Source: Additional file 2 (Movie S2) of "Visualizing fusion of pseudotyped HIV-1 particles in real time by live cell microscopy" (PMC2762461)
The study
The authors make HIV-1 particles carrying the envelope protein (Env) of ecotropic mouse leukemia virus, with one fluorescent label on Env and another on the matrix (MA) layer beneath the viral membrane. They use live-cell microscopy to study how such particles enter cells at the plasma membrane.

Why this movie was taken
It follows the whole particle population under a cell. Particles labelled with Env.YFP (fusion-competent Env) and MA.mCherry were stuck to fibronectin-coated glass, and DFJ-8 cells, which carry the receptor for this Env, were allowed to settle on top at 37°C. This file shows only the Env.YFP channel (the green channel, displayed here in grey); brightfield and MA.mCherry views of the same field are separate files. The cell itself carries no label. Single-plane epifluorescence, one panel, 1 frame per minute for 20 min, starting when the cell attaches to the glass. No scale bar or clock; pixel size not stated.

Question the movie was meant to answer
Does the Env.YFP signal change in amount or distribution over time where a cell contacts the particles, compared with glass without a cell?

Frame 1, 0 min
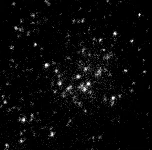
Each bright spot is a concentration of YFP-tagged murine leukemia virus Env, taken to be an HIV-1 particle or small cluster held to glass by fibronectin. In the companion MA.mCherry view only about half of the brighter Env spots have an MA partner, so some may be vesicles or particles without labelled MA. From other work, ecotropic Env is a trimer whose surface subunit binds the cationic amino acid transporter mCAT-1 (PMC13022406). Binding triggers the transmembrane subunit to insert into the target membrane and refold, pulling the two membranes together. After fusion, Env becomes part of the cell's membrane and can diffuse away, so a concentrated spot should dim or vanish. Uptake of whole particles could also remove spots, and in many cells ecotropic entry goes through endosomes (PMC3523128). Particles without a cell provide the comparison for bleaching and focus.

At this moment the DFJ-8 cell has just attached, and Env is still concentrated in discrete particles across the field. Their unequal brightness probably reflects different Env loads, clustering and focus. Spots are denser near the centre, amid a faint diffuse haze; the companion brightfield view places the still-rounded cell over this dense group. The haze could be autofluorescence or Env out of focus on the cell. A single frame cannot show whether any particle has already fused; this is the baseline for later loss or redistribution.

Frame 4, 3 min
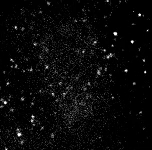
The particles beneath the cell are losing concentrated Env, while most on open glass are not. Several of the brightest central particles have faded within the first minute and others dim in the second, so the loss is staggered, as expected if each particle meets receptors and triggers separately. By 3 min, Env contrast at sites under the cell that also carry MA has fallen to roughly 40% of its starting value, whereas comparable sites on glass have not dimmed. The glass particles come into sharper focus over these minutes and receive the same light, so neither blur nor bleaching explains the difference. The companion MA.mCherry view shows MA remaining at most of these sites, which favours fusion over uptake or detachment. Some central clusters persist and may be unengaged or not yet triggered.

The loss is not confined to the centre: a few Env spots beside the cell's ruffling lower edge also vanish. On the lower left, one bright particle leaves its site between 1 and 2 min and reappears a short way off; its MA moves with it, so this is a displaced particle, not a fused one.

The diffuse signal drops at 1 min, then returns by 2–3 min over a much wider area as the cell spreads. Env diffusing through its membrane could contribute, but so could autofluorescence, focus or display scaling, so the haze alone does not show fusion.

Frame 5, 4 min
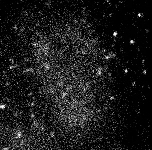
Env is becoming less concentrated in particles across the hazy, cell-covered region, but this minute's change cannot be credited to fusion. Several central particles that were distinct at 3 min have sunk into the haze, and bright ones toward the left edge have dimmed or vanished, while a few clusters remain faintly visible. Fusion, with Env spreading into the plasma membrane, would produce this pattern.

However, particles on the cell-free glass weaken by a similar proportion, about 15% on average: the brightest stay in place, but several dimmer ones fade sharply. They have no cell to fuse with, and their spots broaden by roughly 40%, so a loss of focus is the likeliest main cause.

The haze strengthens about threefold within this minute. A handful of dimming particles could hardly supply so much signal, so the haze is not a measure of released Env; cell autofluorescence seen at a different focus is more likely, with some display scaling. Near the left edge, one bright particle disappears as a neighbouring site brightens, probably through movement of the particle. The useful test is whether the lost spots return.

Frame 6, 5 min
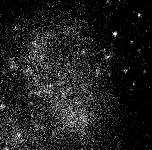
Env under the cell shows no clear further release this minute: the spots that sank into the haze by 4 min have mostly not returned, but their average contrast hardly changes. A few more concentrated signals fade, including a particle at the cell's margin toward the open glass and the bright one at the far left edge. The margin particle loses most of its signal, which could be fusion, movement or uptake.

Particles on cell-free glass hold their positions, but several dim sharply and broaden while the brightest persists. They lose more than the particles under the cell do, although they have no membrane to fuse with. Focus is therefore the likeliest cause of this minute's dimming, and the absence of spots under the cell cannot yet be read as lasting release of Env.

The haze is patchier, with broad brighter areas near the cell's centre and lower part. Moving autofluorescent cytoplasm, membrane folds or released Env could all cause this; these patches are too diffuse to be called new particles.

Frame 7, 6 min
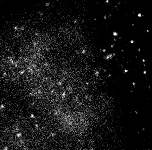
Many particles under the presumed cell still hold concentrated Env: sharp spots reappear within the haze at 6 min, several at sites that were only faintly marked at 5 min. Fusion is effectively one-way, since Env that has diffused into the plasma membrane would not regather at its old site within a minute, so these particles had probably not yet fused.

Particles on cell-free glass sharpen and brighten in place at the same time, and the cluster near the cell's margin resolves into separate spots. Bleached YFP would not normally recover like this, so restored focus is the likeliest cause, and much of the 4–5 min dimming was defocus.

Env spots under the cell remain sparser and weaker than those on glass, although they were denser near the centre at the start. That remaining deficit fits fusion of some particles, but uptake or residual defocus could contribute. The haze persists but is fainter, so it still cannot measure released Env.

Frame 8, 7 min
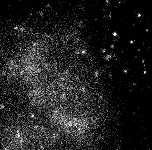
Env under the presumed cell again looks less concentrated, but this minute does not securely show new fusion. Several spots that had reappeared by 6 min sink back into the haze, most clearly in the central group. Particles on cell-free glass, which have no membrane to fuse with, lose signal too: dim ones nearly vanish, and the cluster near the cell's margin blurs. Since similar losses reversed at 6 min, focus probably contributes again, although some of the central particles could have fused.

A few particles under the cell still hold concentrated Env, including one in the lower part and one near the margin facing the glass. These have probably not fused, perhaps because they lack close receptor contact.

The haze strengthens in much the same broad patches as before. Env from these few particles, diluted across a whole plasma membrane, should be very faint, so autofluorescence from thicker parts of the cell, or display scaling, is the likelier source.

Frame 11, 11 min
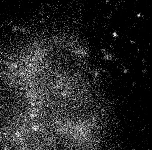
Env becomes less concentrated at nearly every site by the end of these four minutes, under the cell and on bare glass alike, so fusion cannot be read off the loss alone. The two holdouts noted at 7 min, in the lower part of the cell and near its margin, stay compact through 9 min, supporting the view that they had not yet fused. By 11 min each has given way to a broader, fainter patch. Env starting to spread would look like this, but so would blur.

Particles on cell-free glass settle the matter in favour of blur. They stay about as bright to 8 min, then fade between 9 and 11 min while spreading out in place, and several of moderate brightness become faint. Loss of focus broadens a spot like this; bleaching would dim it without widening it. The two brightest remain visible, but each frame is scaled to its brightest particles, so their survival says little about bleaching.

The haze now fills formerly darker gaps in the lower part of the cell. In the companion brightfield view the cell's lower left margin advances over this period, so spreading autofluorescent cytoplasm is the likely source, helped by the change of focus; with so few spots dispersing, it is unlikely to be mainly released Env.

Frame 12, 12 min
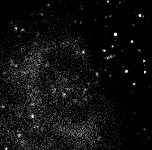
Particles on cell-free glass still carry concentrated Env: within one minute they sharpen and brighten at their old sites, including many that had nearly disappeared by 11 min. Bleached YFP would not recover like this, so restored focus is the likely cause.

Under the presumed cell, compact Env also returns at a few sites, including one in the lower part, one near the centre and two along the margin facing the glass. Env already dispersed in the plasma membrane would not regather, so these particles have probably not fused.

With focus restored, the contrast is informative: the once densely dotted central region now holds only sparse, mostly weak spots, while the neighbouring glass keeps many bright ones. Of the central sites that carried both Env and MA at the start, most have lost over half their Env, yet in the companion MA.mCherry view MA is still sharp at most of them. Env leaving while MA stays fits fusion better than uptake of whole particles, detachment or lifting out of focus. The haze weakens as Env spots sharpen, so it is still not a measure of released Env.

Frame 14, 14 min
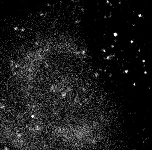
Env distribution barely changes over these two minutes, so fusion under the presumed cell seems to have slowed or stalled, with no clear new release. The particle in the lower part of the cell keeps its Env compact and fixed at the same site, as does one at the upper margin facing the glass. Having stayed put, they are probably still held by fibronectin rather than taken up and transported. They may lack close receptor contact or be unable to fuse: in murine leukemia virus, Env becomes fully fusogenic only after viral protease trims its cytoplasmic tail (PMC9967133). Neither has a clear MA partner in the companion view, even at the start, so they may instead be Env-bearing vesicles or particles without labelled MA.

The central spot and the lower margin spot soften slightly but keep nearly all their Env contrast, and both carry MA. Particles on cell-free glass are also steady on average, so no Env spread needs to be invoked.

The sparse pattern under the cell persists beside many bright particles on glass, so the cell-associated deficit is not a one-frame effect. The haze strengthens again without clear particle loss, further evidence against reading it as released Env.

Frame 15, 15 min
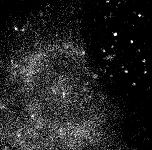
Env still shows no secure new release this minute. The long-lived particle in the lower part of the presumed cell loses about a fifth of its contrast but keeps a compact core at the same site, whereas completed fusion should let its Env diffuse away. Particles on cell-free glass, including a small cluster that blurs into a grainy patch, also weaken by about a tenth and broaden, so another slight focus change probably explains much of the dimming. Partial Env loss from a multi-particle spot remains possible.

The best candidates for cell-dependent loss lie toward the upper edge of the haze, where two weak particles lose about half their contrast while a nearby pair stays compact. The companion brightfield view shows the cell's margin there drawing back, not spreading, so late first contact is an unlikely trigger; fusion after longer contact, or disturbance as the edge withdraws, would fit better. Weak spots have vanished and returned before, so they need to stay absent in later frames.

The haze strengthens again as the particles blur, the pattern already seen at 7 min, so it still does not measure released Env.

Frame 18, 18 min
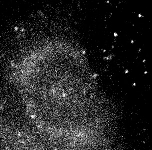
Env under the presumed cell has settled into a small residual set of compact particles, with no clear new release in these three minutes. The long-lived particle in the lower part of the cell regains brightness at 16 min and stays at its site through 18 min, so its dimming at 15 min was not the partial Env loss I had left open. The central particle and the upper margin particle also weaken and return, as does one of the upper pair. These particles have probably not fused, because they lack productive receptor contact, carry non-fusogenic Env or, where no MA accompanies the Env, are not complete particles. The lower margin particle shifts slightly inward as the cell's edge draws back, taking its MA with it, so its fading at the old site is mainly movement.

Of the weak particles dimmed at the upper edge, one returns at 16 min before fading again, and both are faint by 18 min, which keeps late fusion possible there. However, several dim particles on cell-free glass have also faded while brighter neighbours persist, so bleaching or focus could explain both losses.

The central deficit relative to glass remains the better evidence for fusion. The haze stays strong even while the glass particles are sharp, so focus alone does not set its level; more autofluorescent cytoplasm near the glass is a likely source.

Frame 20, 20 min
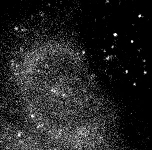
The movie ends with some particles under the presumed cell still holding compact Env and no secure new release. The long-lived lower particle and the upper margin particle persist. The central particle also keeps its Env, and spots beside it and in the lower part of the cell, seen intermittently in earlier minutes, blur at 19 min and sharpen again at 20 min. Env already released into the plasma membrane would not regather this way, and a cluster on glass resolves at the same time, so focus probably explains the change.

The two weak spots that dimmed at the upper edge at 15 min have not returned, although other weak spots near them persist. At one of these sites MA remains in the companion view, shifting slightly with the edge, so late Env loss there stays possible. The lower margin particle, now displaced slightly inward with the retreating cell edge, has about half its 18 min Env contrast at 19–20 min while the glass particles hold steady and its own MA persists. That makes it a candidate for late Env loss, but its signal has wavered before.

Overall, the central Env deficit compared with glass, with MA still present at most of the affected sites, fits early fusion of some particles, though blur exaggerated the loss at times.

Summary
HIV-1 particles carry YFP-tagged murine leukemia virus Env and are held on fibronectin. From other work, Env binds mCAT-1 on the cell (PMC13022406) and refolds to merge the membranes, after which it can diffuse into the plasma membrane.

At 0 min, Env was concentrated in many particles beneath the attaching cell. Several of the brightest central particles faded one after another over 1–3 min as the cell spread, while most on neighbouring glass stayed bright and came into sharper focus. Further dips at 4–5, 7 and 11 min occurred on glass too and largely reversed at 6 and 12 min, so they were mostly defocus.

By 12–14 min, the central region held only sparse compact Env beside many bright particles on glass. That residual set largely persisted to 20 min without secure new release. Early fusion of some particles, leaving a remainder that did not lose Env, fits best.

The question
Yes for amount, not for redistribution. Of 14 sites under the early cell that carried both Env and MA at 0 min, 11 lost more than half their Env contrast by the sharp later frames, against 1 of 5 such sites on glass. Most of the loss came within about 3 min. The 5 and 11 min frames exaggerate it through blur.

In the companion MA.mCherry view, MA stays at 9 of those 11 sites, which favours fusion over uptake or detachment. At least one other vanished spot was a whole particle that moved, with its MA, to a nearby site. The numbers are small and there is no fusion-defective Env control here.

Spread of Env into the cell membrane is not shown. The haze follows the cell seen in brightfield, varies with focus and, late in the movie, stays strong while the particles are sharp; it probably includes autofluorescence. Each frame is scaled to its brightest particles, so absolute haze and bleaching cannot be read.

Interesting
1. Loss has two phases: several bright particles lose Env within about 3 min, yet others keep compact Env to 20 min. The most stable survivors, in the lower part of the cell and at the upper margin, have no clear MA partner, so they may be Env-bearing vesicles or particles without labelled MA; the central survivor does carry MA and may lack contact or mature Env. Moderate confidence in the pattern, low in the cause. Test by mapping contact with TIRF or interference reflection, and by comparing Env unable to shed its R peptide.

2. Several of the brightest central particles lose their Env, while some initially modest spots persist. More Env might favour fusion, but bright spots may be clusters, central ones may meet the cell first, and the modest survivors often lack MA. Low confidence. Test by tracking survival of MA-positive particles against initial Env/MA ratio and contact time.

3. A darker area within the upper haze, bounded by a brighter arc, is visible at 14 and 20 min. It could be the nucleus excluding cytoplasmic autofluorescence, which would support a cellular source for the haze, but brightfield shows no clear nuclear outline there. Low confidence. Test with a nuclear dye and cells on particle-free glass.

